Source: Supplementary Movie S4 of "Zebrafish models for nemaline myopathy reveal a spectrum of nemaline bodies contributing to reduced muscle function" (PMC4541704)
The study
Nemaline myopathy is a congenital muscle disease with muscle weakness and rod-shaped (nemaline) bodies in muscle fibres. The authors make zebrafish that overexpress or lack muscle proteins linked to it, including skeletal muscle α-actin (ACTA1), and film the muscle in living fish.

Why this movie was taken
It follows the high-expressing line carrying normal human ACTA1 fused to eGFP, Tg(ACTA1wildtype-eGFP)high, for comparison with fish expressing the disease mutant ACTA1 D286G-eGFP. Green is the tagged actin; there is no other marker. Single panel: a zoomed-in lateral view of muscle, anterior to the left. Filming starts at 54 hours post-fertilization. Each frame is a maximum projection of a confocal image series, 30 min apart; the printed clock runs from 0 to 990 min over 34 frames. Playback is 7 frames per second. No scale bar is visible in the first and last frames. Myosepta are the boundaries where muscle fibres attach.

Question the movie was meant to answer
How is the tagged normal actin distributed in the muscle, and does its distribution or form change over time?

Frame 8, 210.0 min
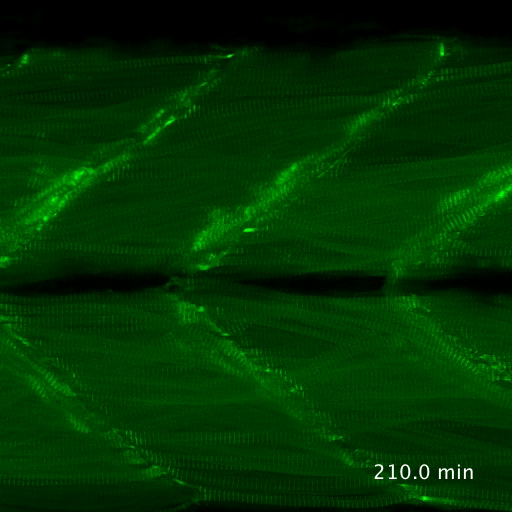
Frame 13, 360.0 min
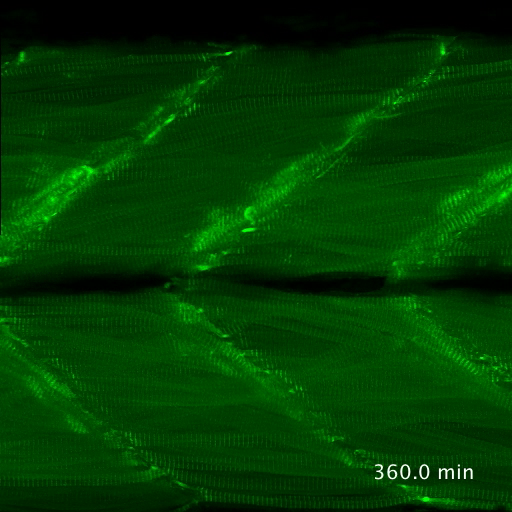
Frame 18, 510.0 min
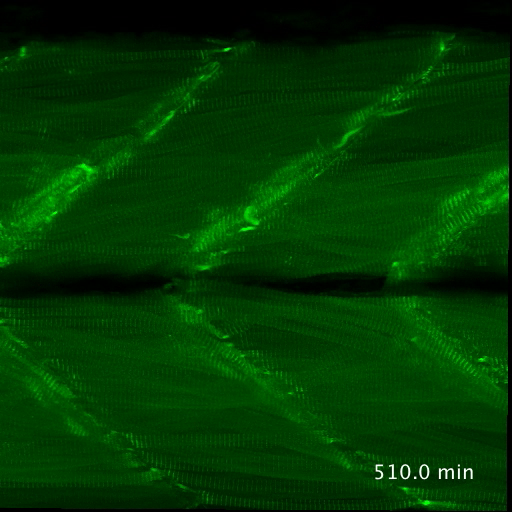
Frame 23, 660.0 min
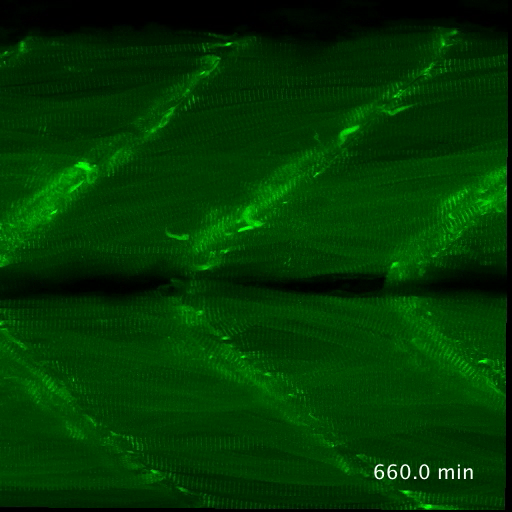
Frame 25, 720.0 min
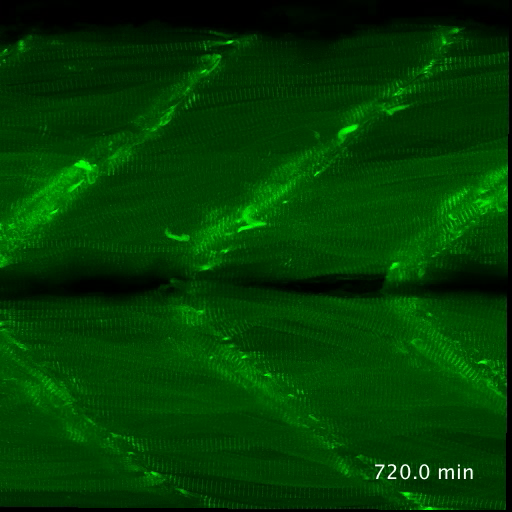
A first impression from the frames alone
Aggregate-like bodies arise from thin flexible strands that lengthen, then kink, fold and compact. Seen: a smooth wavy band (about frames 16-20) shortens into a plump body by frame 25. A tapered extension bends into a V, then a wedge. A hook joins the neighbouring streak and ends in a knob. A fine strand anterior to the plump body lengthens up to about frame 30, then thickens and kinks by frame 34. Several structures at different times follow this strand-to-body order, so the globular form may be a late stage and not the way deposition starts. Inference: actin bundles lose tension and buckle, or crosslinkers or myosin fold them. The background does not mention a strand stage.

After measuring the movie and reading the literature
One actin clump formed from a bent strand
In one living fish whose muscle carries too much normal tagged actin, 1 of 30 bright bodies traced back from the last frame clearly began as a thin curved strand that shortened and thickened into a compact clump, while others began as dots, grew from one end of a line, or stayed elongated.

When fish muscle carries too much normal actin, bright deposits build up where fibres meet the myosepta. The authors call them globular aggregates. The first reader proposed that such bodies arise from thin flexible strands that lengthen, kink and compact. That order holds for 1 of the 4 structures named, and for 1 of 30 bright bodies traced back from the last frame, in one fish. The tests that would settle the cause (3D stacks, shorter intervals, membrane markers, blocked contraction) cannot be run here.

The one case is the wavy band. A faint line about frame 12 becomes an S-shaped strand and ends as a plump body. From frame 19 to 34 its contour shortens from 40 to 26 px, its width rises from 4.3 to 7.3 px, and its normalised signal rises by about half. A fixed brightness level also shows shortening, from 32 to 26 px between frames 18 and 26. The bright core, though, hardly shortens, so what goes is mainly the dim tail. Folding alone cannot explain the gain in signal. Growth of the upper part with loss of the tail remains a serious rival.

Much goes against a rule. A second line, which I first counted as a repeat, only swells at one end while a dim line stays attached. The tapered extension bends and forms a nodule but stays elongated. The fine strand has a tip knob before its later extension. The central hook is curved when first seen, beside a short bar. The anterior hook runs the other way, from an 8 px dot to a 32 px hook. In the census, three bodies are compact or diffuse at first sight, two run from dot to strand, and four stay elongated.

Drift is small. Tilt cannot be excluded, but would not readily shorten, widen and brighten the band together. Buckling, lost tension, myosin and crosslinkers are untested.

No other movie repeats it. The mutant bar I checked breaks. The younger fish of this line shows no resolvable sequence, but at lower zoom, so that is not a fair test.

The paper says normal actin never made rod-like structures and produced only globular aggregates. Movie S4 shows curved elongated forms that I did not find described in its text, Fig. 8 or Supplementary Figs S1 and S2. Rods feeding aggregates is already reported for the mutant. What is left is narrow: elongated forms occur without the mutation, and one became a compact clump.

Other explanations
1. Growth at one end, with the thin remainder dissolving or outshone. For: signal gain of about 50% in the wavy band; its bright core (level 2.1) hardly shortens; #14 clearly does this. Against: the wavy band's dim outline shortens at fixed levels 1.7 and 1.9, so peak brightness alone does not explain it. About 0.35 for the wavy band.
2. Tilt, or a flat plate turning from edge-on to face-on, in a maximum projection. For: no stacks. Against: tilt alone would not easily widen 4.3 to 7.3 px and brighten steadily. About 0.15 for the wavy band, about 0.3 for the extension and fine strand.
3. Fibre-end or membrane remodelling: the strand is the edge of a fibre end. For: the wavy band lies along the myoseptum and not the fibre axis. Against: neighbouring patches moved by only about 1-3 px. No membrane marker. About 0.2; can coexist with real shape change.
4. Drift, focus, bleaching: under 0.05.
Rivals overlap and do not sum to one.

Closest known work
NEAREST, opened: PMC4541704 (the source). Same: septal aggregates form in this line; in the mutant, rods fragment and feed aggregates. Differs: mutant, mostly straight rods, fragmentation; wild type said to make only globular aggregates. Left as new: curved elongated forms in the wild-type line in 1 fish, and 1 of 30 bodies passing from strand to compact.
PMC4257009 (passages opened): tmod4 zebrafish mutant has actin- and actinin-positive cytoplasmic rods and aggregates of various shapes, with Lifeact-GFP live imaging. Differs: loss of tropomodulin; no change of form over time in the passages read.
Search abstracts only, not opened: PMC3235150 (D286G-EGFP mouse, bodies match actin-EGFP aggregates); PMC1779783 and PMC2657152 (actin mutants in cultured cells); PMC8319318 and PMC3388086 (contracting actin bundles or networks, leads for mechanism only). Five searches; absence from them is weak evidence.

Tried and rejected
Second example #14: first counted as strand to compact body; at fixed levels and closer view it is growth at one end, so withdrawn. Fixed high threshold missed the dim strand stage; replaced by a relative threshold, then checked with fixed lower levels because a relative threshold can make a brightening object seem shorter. General 'strand first' claim tested by census and rejected. S2 bar tested as a repeat and rejected: it breaks. S3 re-viewed closer for the same sequence: none resolvable. Anterior hook crop was misplaced in a check, corrected in a check. Tracing of the fine strand, and of the extension before frame 18, merged with neighbours and was discarded.

